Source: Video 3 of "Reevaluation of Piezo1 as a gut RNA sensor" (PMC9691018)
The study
Piezo1 is a stretch-gated ion channel. An earlier report proposed that it also senses single-stranded RNA from gut microbes. The authors test this with calcium imaging and electrophysiology on cultured cell lines, using synthetic RNA, fecal RNA and crude gut-derived extracts.

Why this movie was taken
It belongs to the tests of crude mouse fecal extract. The cells are human HEK293 cells stably expressing the calcium sensor GCaMP6s (shown in grayscale, brighter when calcium rises). The text cites the movie when discussing Piezo1-transfected cells, but the caption does not say whether these cells were transfected. Filtered extract is added by pipette to 5 mg/mL, a dilution chosen to limit the extract's own fluorescence. Ionomycin (10 µM), a calcium ionophore, is added last as the reference for normalization. Printed labels name the treatment. Widefield imaging, 10x air objective; 5 min in all, 1 s of video is 30 s of real time. Printed scale bar 50 µm.

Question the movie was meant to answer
Does calcium in these cells change during exposure to fecal extract, and if so, in which cells and when?

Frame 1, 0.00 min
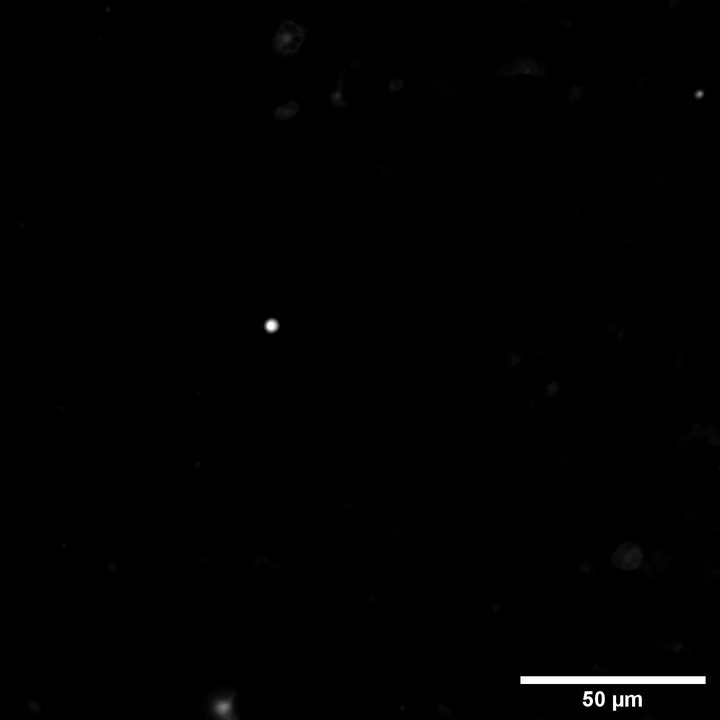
These HEK293 cells appear to be resting, with cytosolic calcium low enough that most of the GCaMP6s is unbound and barely fluoresces. Nearly the whole field is dark as recorded, and only strong brightening brings out scattered faint cells. The dark areas may well hold more cells that are too dim to see. No treatment label is printed yet, so I take this as the baseline.

In cells generally, pumps in the plasma membrane and ER hold cytosolic calcium near 100 nM, far below the level outside and in the ER. Calcium can therefore rise in two main ways: entry through channels such as Piezo1, or release from the ER through IP3 receptors after Gq-coupled receptors are activated. GCaMP6s reports the rise but not its source. Crude fecal extract holds many molecules besides RNA, so a response alone would not implicate Piezo1, particularly as transfection is not stated here. Ionomycin will later show which cells carry working sensor.

A few cells already stand out, including one with dark, vacuole-like holes and a rounded one beside a dimmer neighbour. They may express more sensor, or be stressed with raised calcium; one frame cannot separate these. The small, uniformly bright disc is probably debris or a dead cell.

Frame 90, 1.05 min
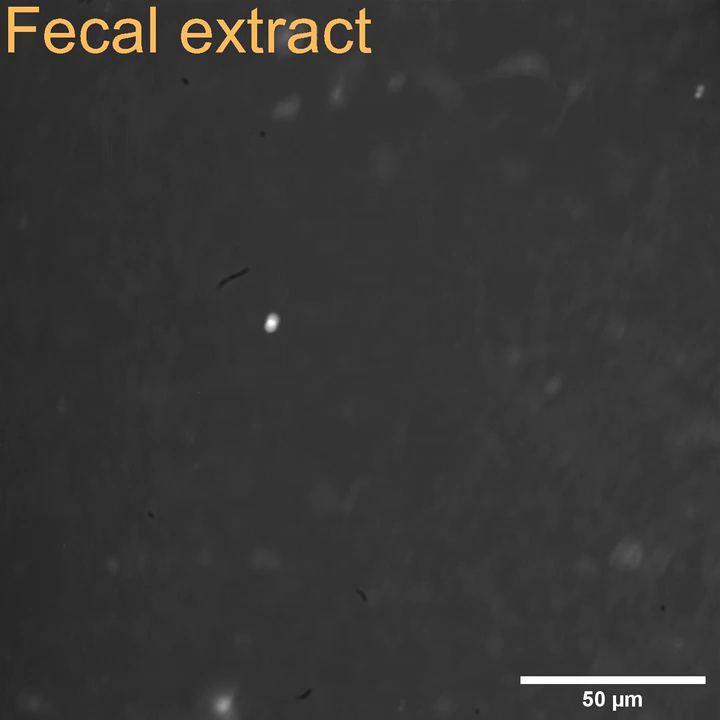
The extract is now on the cells, and most of this brightening probably comes from the extract rather than from calcium. Through the first minute the dim cells held steady, with no spontaneous calcium events, and the glow arrived only just before this frame. Signal has risen almost evenly across the field, including between cells, whereas GCaMP6s sits inside cells and would brighten them individually. Fecal material commonly fluoresces in the green, from flavins and other pigments, and the dilution used here limits that glow without removing it.

The cells seen at baseline, such as the spread cell and its slender neighbours, are still recognisable and stand above the raised background by about as much as they did above the dark one. Faint elongated outlines have emerged, most likely resting cells that were too dim to display before and are now lifted above black by the added light. They are not evidence of a calcium rise.

No widespread, strong calcium response is evident here. Gq-driven release can begin within seconds of agonist arrival, but mixing may be incomplete.

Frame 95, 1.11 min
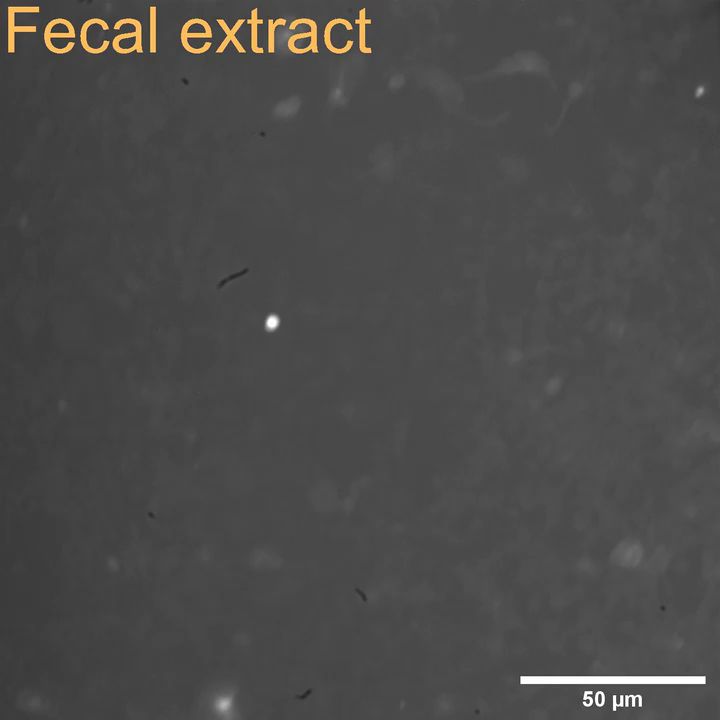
The extract's fluorescence is still building up around the cells, and the cells themselves show no clear calcium response. In about 3 s the whole field has brightened by a similar step, cell-free gaps included. The rounded cell and its dim neighbour rise by about as much as their surroundings, so their contrast has not grown. Calcium release or entry through channels would lift individual cells above the background, usually at differing times and to differing degrees.

The faint outlines persist without gaining contrast, as expected of resting sensor made visible by the added light. The thin processes of the spread cell's neighbours look crisper, so the last frame probably also blended a small shift during pipetting.

Pipetting also exerts shear that could in principle open Piezo1, which HEK293-family cells express natively (PMC7930019), but no cell visibly flashes here. A small rise could still be hidden under the added light, and slower responses remain possible.

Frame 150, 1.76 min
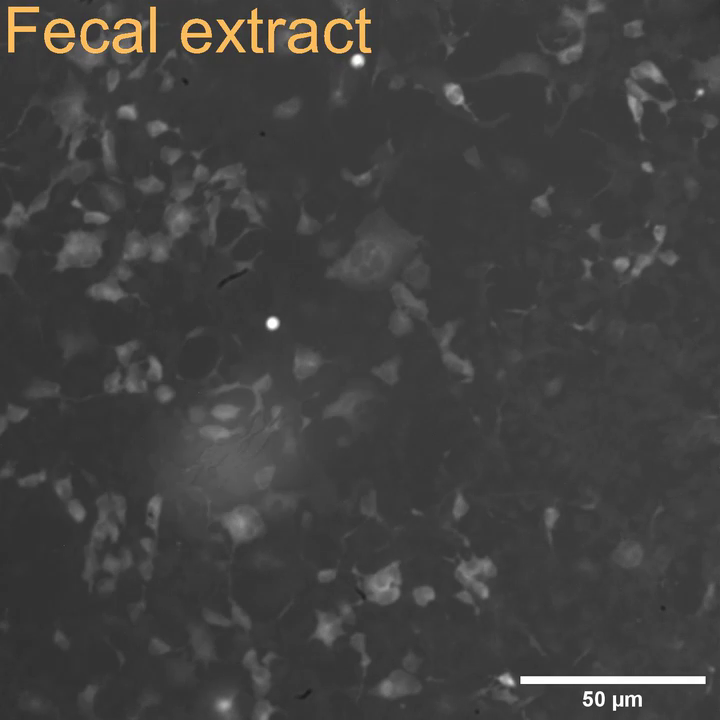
Calcium is now rising in dozens of HEK293 cells, the first clear response to the extract. It begins about half a minute after extract is first evident: a handful of separate cells, scattered across the field, brighten near 1.5 min, then recruitment speeds up sharply, the number of active cells roughly tripling over the last 6 s and densest among the clusters on the left. One of the first to join is a very large flat cell near the centre with several dimmer, nucleus-like compartments. This signal fills individual cell bodies and processes while the background falls, so extract fluorescence cannot explain it. The hazy patch drifting past shrinks and brightens as it moves, so it is probably one floating clump of cells or material sinking toward the layer; cells it crosses stay bright after it moves on.

Early responders, such as the paired spindle cells, remain bright for over 10 s, so their rise is not a brief flash. The delay and staggered onsets fit Gq-driven store release, perhaps spread by ATP from neighbours, but gradual membrane damage or channel entry also fits. Piezo1 is not singled out.

The dark areas did hold dim cells. The spread and rounded cells visible at baseline barely change, so they may be unhealthy or unresponsive.

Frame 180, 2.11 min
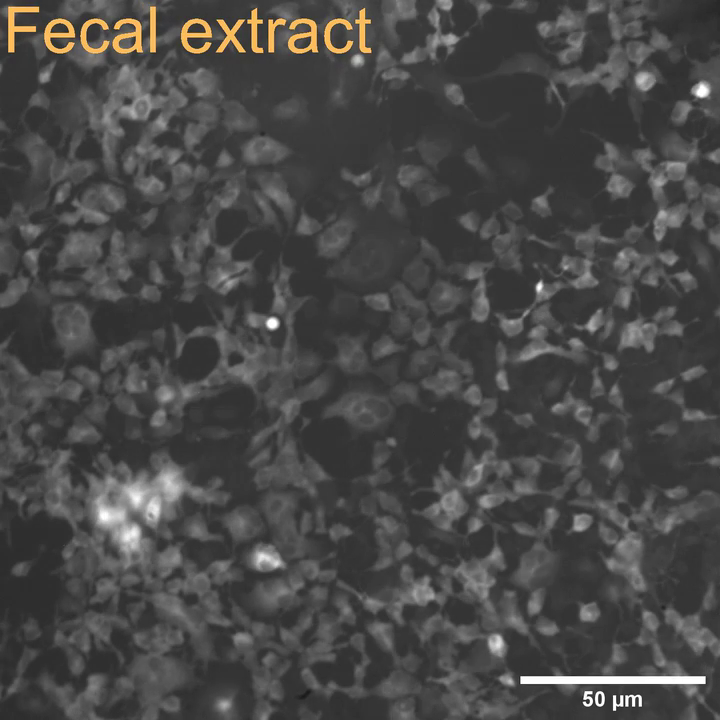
The calcium rise has now spread through most HEK293 cells in view within about 20 s. Recruitment runs broadly from the already active left-hand clusters through the centre, reaching many right-hand cells last, but onsets overlap widely along the way. Cell-free gaps stay dark, so this is sensor inside cells, not extract glow. The staggered front probably reflects extract mixing unevenly, ATP passing between neighbours, or the gap junctions that HEK293 cells natively form (PMC11346430).

The early responders are already recovering: the paired spindle cells fade almost to background while their neighbours rise. That fits store release followed by pumping out, and weakens lasting membrane damage for those cells, though the departing haze exaggerates their drop.

Such broad participation suggests a property most cells share, such as endogenous Gq-coupled receptors; native muscarinic M3 is one known example in HEK293 (PMC13577693). Patchy transfection would predict patchier responses, but HEK293 cells have some native Piezo1, so it is not excluded.

The haze drifts and condenses into a very bright, blurred cluster, probably a loose clump settling onto the layer. Another bright body nearby behaves differently: an angular, cell-shaped outline rises in place from dim to near the top of the display within about 10 s, more likely an attached cell with a strong response.

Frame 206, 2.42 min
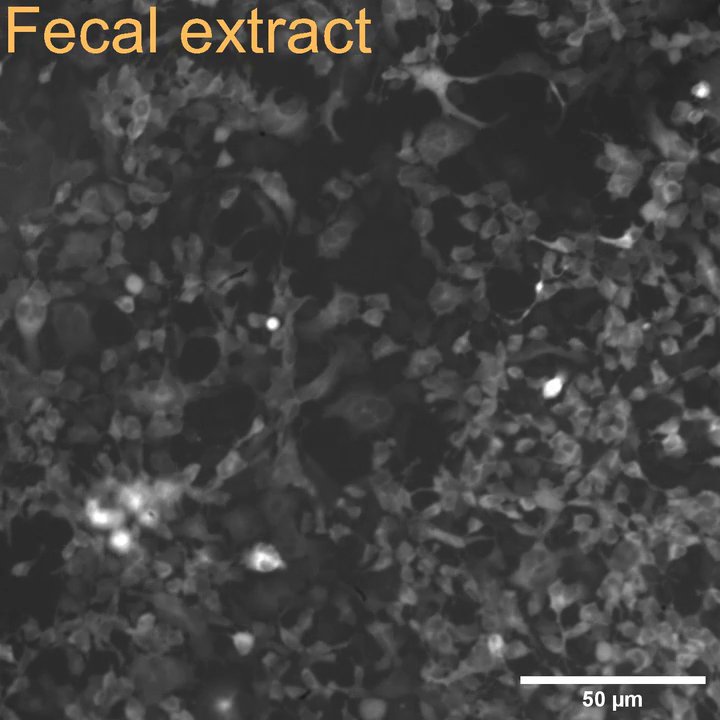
The calcium response is now turning over: cells that responded first are recovering while others are still starting. Many left-hand and central cells have dimmed, including the large spread cell near the centre. Meanwhile, lower-right cells joined quickly at about 2.2 min, filling gaps between cells already active. Since some of those neighbours are fading, each cell appears to run its own rise and recovery. This fits store release ended by pumps, and perhaps receptor desensitisation. It argues against general membrane rupture, but transient channel entry remains possible.

Latency also differs between neighbours. A star-shaped cell near the top lights along its processes only after about 2.3 min, roughly 50 s after the first responders, although cells around it were already active. Uneven mixing alone explains that poorly; receptor number or ATP relay may contribute.

One compact body brightens in place within seconds and stays bright. It occupies the position and shape of a dim cell already visible at baseline, so it is an attached cell with a strong, delayed calcium rise rather than a loose cell settling. The lower-left cluster also stays put and now resolves into rounded bodies, favouring a clump of loose, rounded cells over extract.

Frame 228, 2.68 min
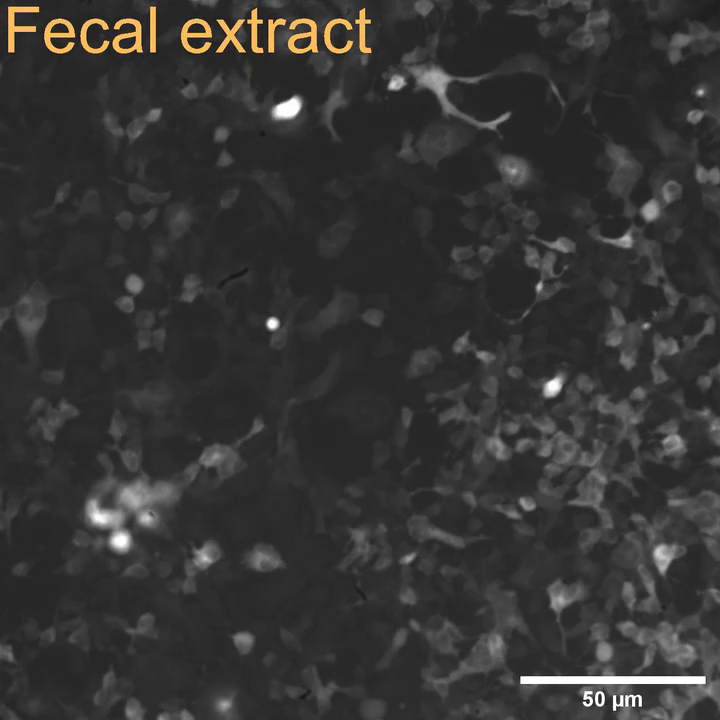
Calcium is now being cleared across most of the culture, so the response is ending even though the extract is presumably still present. Left-hand and central HEK293 cells fade together over about 15 s, including the branching strand near the centre, while many right-hand cells stay raised. Recovery thus roughly follows the order of recruitment, as expected if each cell's response runs for a limited time. Gaps between cells darken far less, so fading extract glow is not the main cause, and bleaching would not follow this order.

Pumps returning calcium to the ER and out of the cell, with receptor desensitisation or partly emptied stores, would explain this. An inactivating channel could also.

Some cells break the pattern: the star-shaped late responder stays bright and fills its lower branch to the tip. A few separate bodies brighten abruptly, one intensely just before 2.6 min. That one is an oval cell near the top that was already faintly visible at baseline, and a small one beside the star-shaped cell also sits where a dim cell was, so these are late responders in the layer rather than settling material. A bright body beside the lower-left cluster is dimming, so lasting overload is unlikely there.

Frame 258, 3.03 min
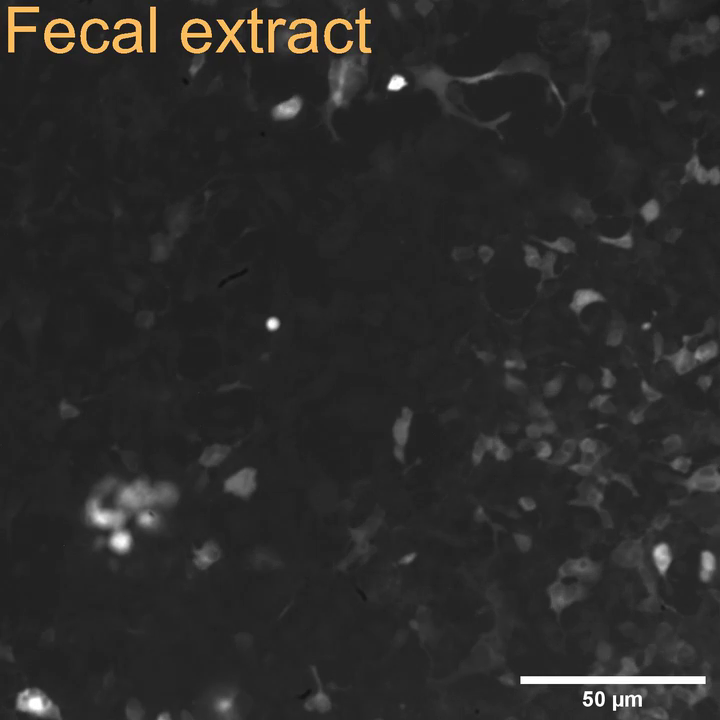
Recovery now reaches the right-hand HEK293 cells, the last large group to respond, while the left and centre have nearly returned to background. The dense right-hand patch thins out cell by cell over about 20 s, so each cell ends its own response, with clearance following recruitment order.

The compact bright cell in the right-hand patch, lit since about 2.2 min, fades almost completely in place, so even its very large rise was a reversible transient rather than lasting damage. The oval cell that lit just before 2.6 min has begun to dim too, but is still bright, and the small one beside the star-shaped cell stays near its maximum.

Calcium has not simply gone quiet. Isolated cells switch on from about 2.8 min, amid recovered or dim neighbours: an elongated cell near the centre, one beside the lower-left cluster, one near the top, and a partner of an already active pair at lower right. These could be late first responses or second spikes, as IP3-driven oscillations produce. Their scatter argues against a fresh wave of extract. The star-shaped cell dims in its body and lower branch while its upper branch brightens, perhaps from spreading calcium or an overlapping cell.

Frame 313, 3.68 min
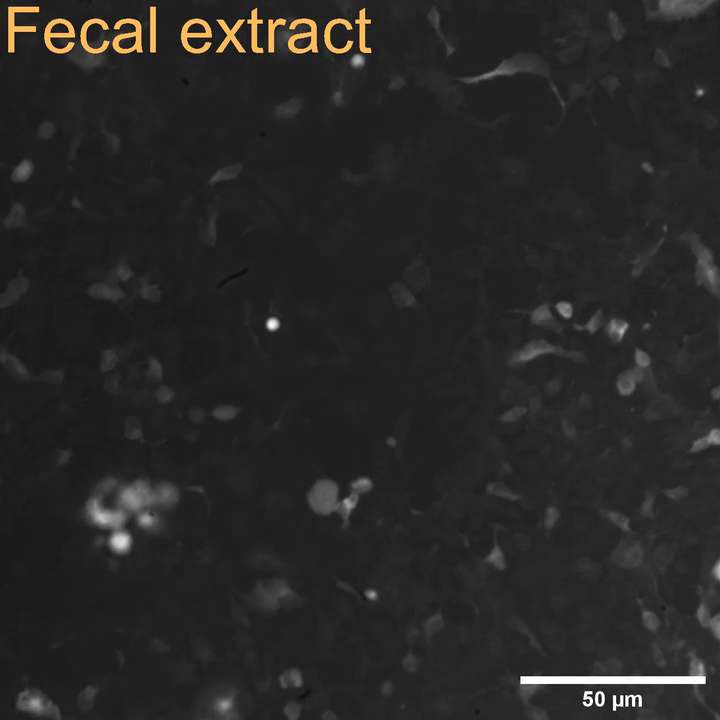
The culture has shifted from one broad calcium wave to scattered, asynchronous transients with the extract still labelled as present. In the right-hand patch, activity passes from one small group of HEK293 cells to another. A rounded pair and a brighter cell nearby rise by about 3.2 min and largely fade by 3.6 min, while different cells switch on at the patch's upper edge. Individual rises last roughly 15 to 30 s, so calcium entry or release still balances against effective clearance.

Cells also light up again in the left and upper-left areas, where the first wave had ended. Some are probably second spikes, which would favour IP3-driven oscillations over a single exhausted response. Near the centre, a small cell brightens, then a large round neighbour, then a third beside them, suggesting local ATP relay, though chance is possible.

The "star-shaped cell" was probably two overlapping cells: its body and lower branch fade while the upper branch stays bright as a separate cell. None of this identifies Piezo1.

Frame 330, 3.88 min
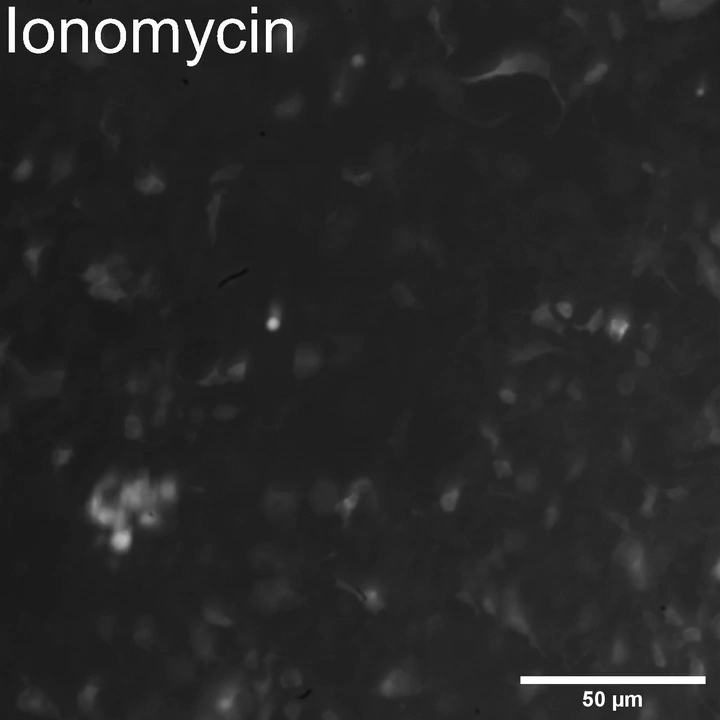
The HEK293 cells were still producing separate calcium transients just before ionomycin, and ionomycin has not yet taken visible hold. Along the near edge of the right-hand patch, an oval cell and a squarish one rise by 3.75 min, then an elongated cell between them, then a rounded cell farther down that peaks near 3.84 min. That order hints at local ATP relay, though independent spikes could also produce it. Meanwhile a spindle cell and a triangular neighbour in the patch fade, as does the large round cell near the centre, so clearance still works. These rises precede the ionomycin label and belong to the extract phase.

Ionomycin carries calcium across the plasma and store membranes without needing receptors or Piezo1, so it should lift nearly every sensor-bearing cell together. No such rise is evident at 3.88 min. Mixing is probably incomplete, and a small shift and blur, doubling the compact bright body, make the sudden widespread dimming unreliable as calcium recovery.

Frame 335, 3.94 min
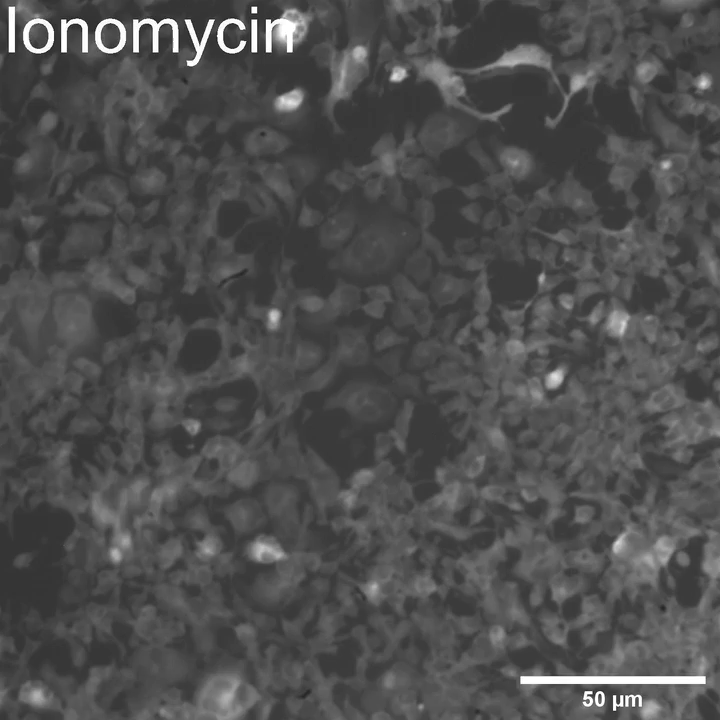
Ionomycin has now taken hold: within about 4 s, calcium rises in nearly every sensor-bearing HEK293 cell. The extract response recruited cells over tens of seconds, whereas this rise is almost simultaneous, as expected when an ionophore carries calcium across membranes and bypasses receptors and channels. The signal fills cell bodies and thin processes. Cell-free holes also brighten, by a little over half as much, probably from out-of-focus light and stirred-up extract.

The culture proves to be a nearly confluent layer, and the rise takes in both large, flat cells near the centre, which had fully cleared their earlier extract responses. Nearly all the cells revealed here, about 95%, had already brightened at some point during the extract, so the extract response really did involve almost the whole layer. Brightness still varies between neighbours, probably through sensor level and cell thickness, and the rise may not have peaked.

The bright lower-left cluster has largely vanished just as living, attached sensor cells should brighten. It was therefore a loosely attached clump, probably rounded cells, displaced by pipetting.

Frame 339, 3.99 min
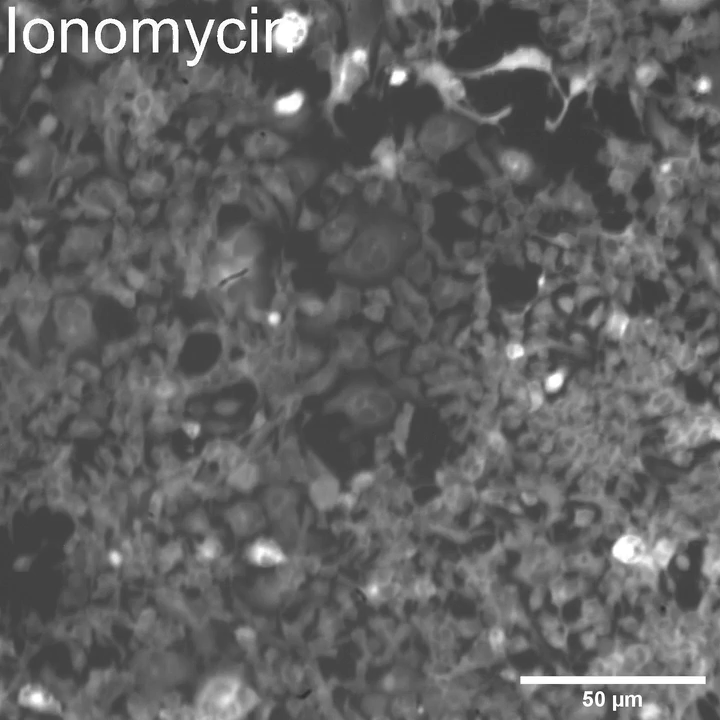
Ionomycin is still driving calcium up: in about 3 s nearly every HEK293 cell brightens further, so 3.94 min was not the peak. Larger cell-free holes gain much less, placing most of the gain in sensor inside cells rather than in added extract glow. The dense right-hand patch climbs strongly, and many cells there now show a bright rim around a dimmer centre, probably cytosolic GCaMP6s surrounding a nucleus that contains less of it. Sharper focus after pipetting also helps.

Rises are unequal. A rounded cell at lower right goes from moderate to near-saturated, and a small cell at the patch's upper-left edge lights up sharply. Thick, rounded cells hold more sensor along the light path, so this need not mean higher calcium. The vacuolated cell brightens too, so its sensor was not saturated at baseline.

The smooth round body near the central hole is the same large round cell that fired a transient from about 3.3 min and had faded, now rising again with its neighbours. A hazy glow over a formerly dark gap left of centre has no such history and is probably loose cells or material moved by pipetting.

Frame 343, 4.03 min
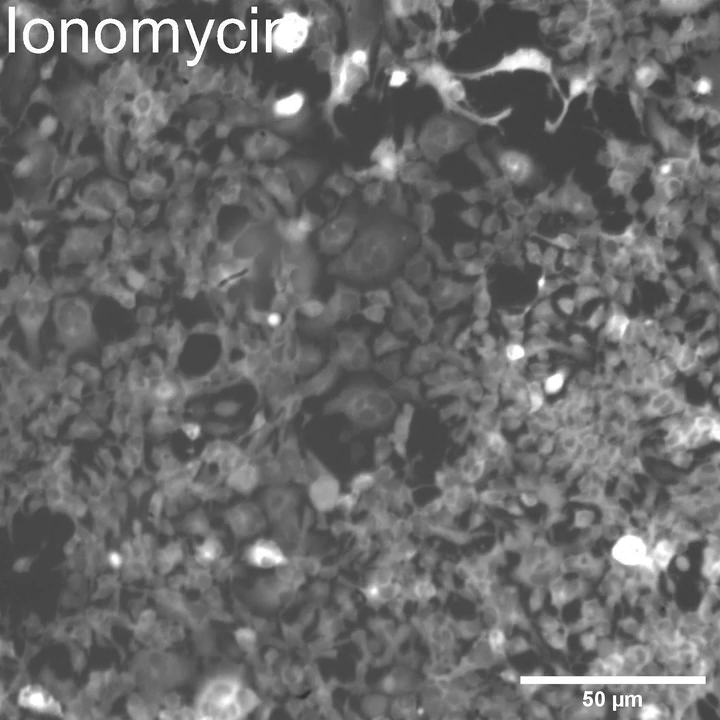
Ionomycin's calcium rise continues but is slowing: over about 3 s most HEK293 cells gain roughly a further fifth, about half the gain of the previous step. Calcium entering through the ionophore is probably nearing a balance with the pumps, or GCaMP6s is approaching saturation; a plateau cannot be confirmed yet. The larger cell-free holes stay dark, so the remaining gain is still in cells, and rims around dimmer nuclei stand out more clearly in the right-hand patch.

The rounded cell at lower right now whites out across its whole body, and the vacuolated cell near the top loses most of its visible holes. Both have probably exceeded the display range, so their true peaks cannot be read here.

Left of centre, the hazy glow shifts toward the large flat cell, covering a gap that was dark and leaving its former area dimmer. That movement favours loose cells or material drifting above the layer over a late calcium response there.

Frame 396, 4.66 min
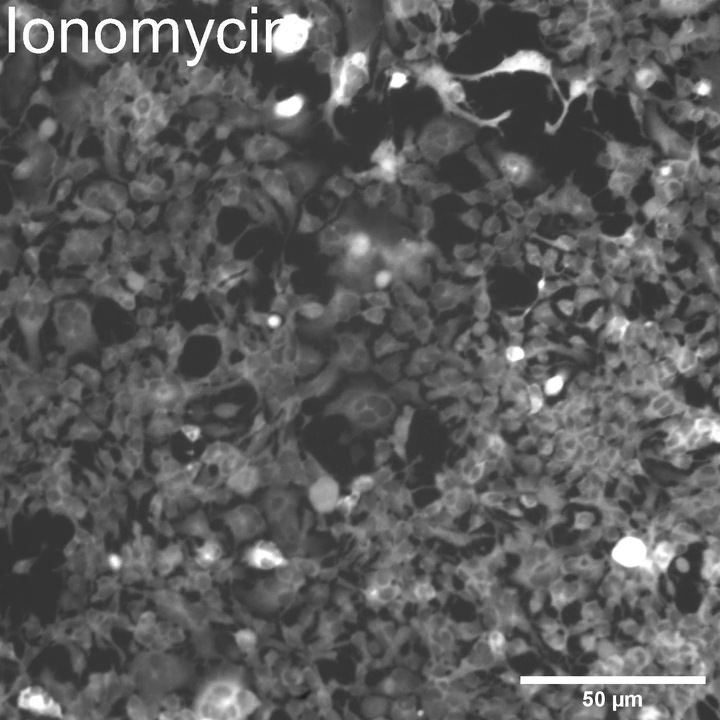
Ionomycin now holds calcium high across the HEK293 layer. The slow rise still under way at 4.03 min added roughly another sixth, crested near 4.2 to 4.3 min, and has since eased by less than a tenth. Cell-free holes darken too, so background glow is also fading. First-wave extract rises lasted only about half a minute. Here the pumps probably still work but are outpaced by the ionophore's steady leak, and near-saturated sensor could hide a modest decline. The scattered on-and-off transients are no longer evident, as expected when calcium is clamped high.

The rounded cell at lower right stays white, with a bright process from a neighbour still attached to its outline. It was round at baseline and does not visibly swell, though a body beyond the display range could hide small changes.

The haze left of centre slides over the large flat cell within about 15 s, then slows as two compact bodies and a diffuse patch. The uncovered cell-free gaps confirm it was loose cells or material, not a calcium response.

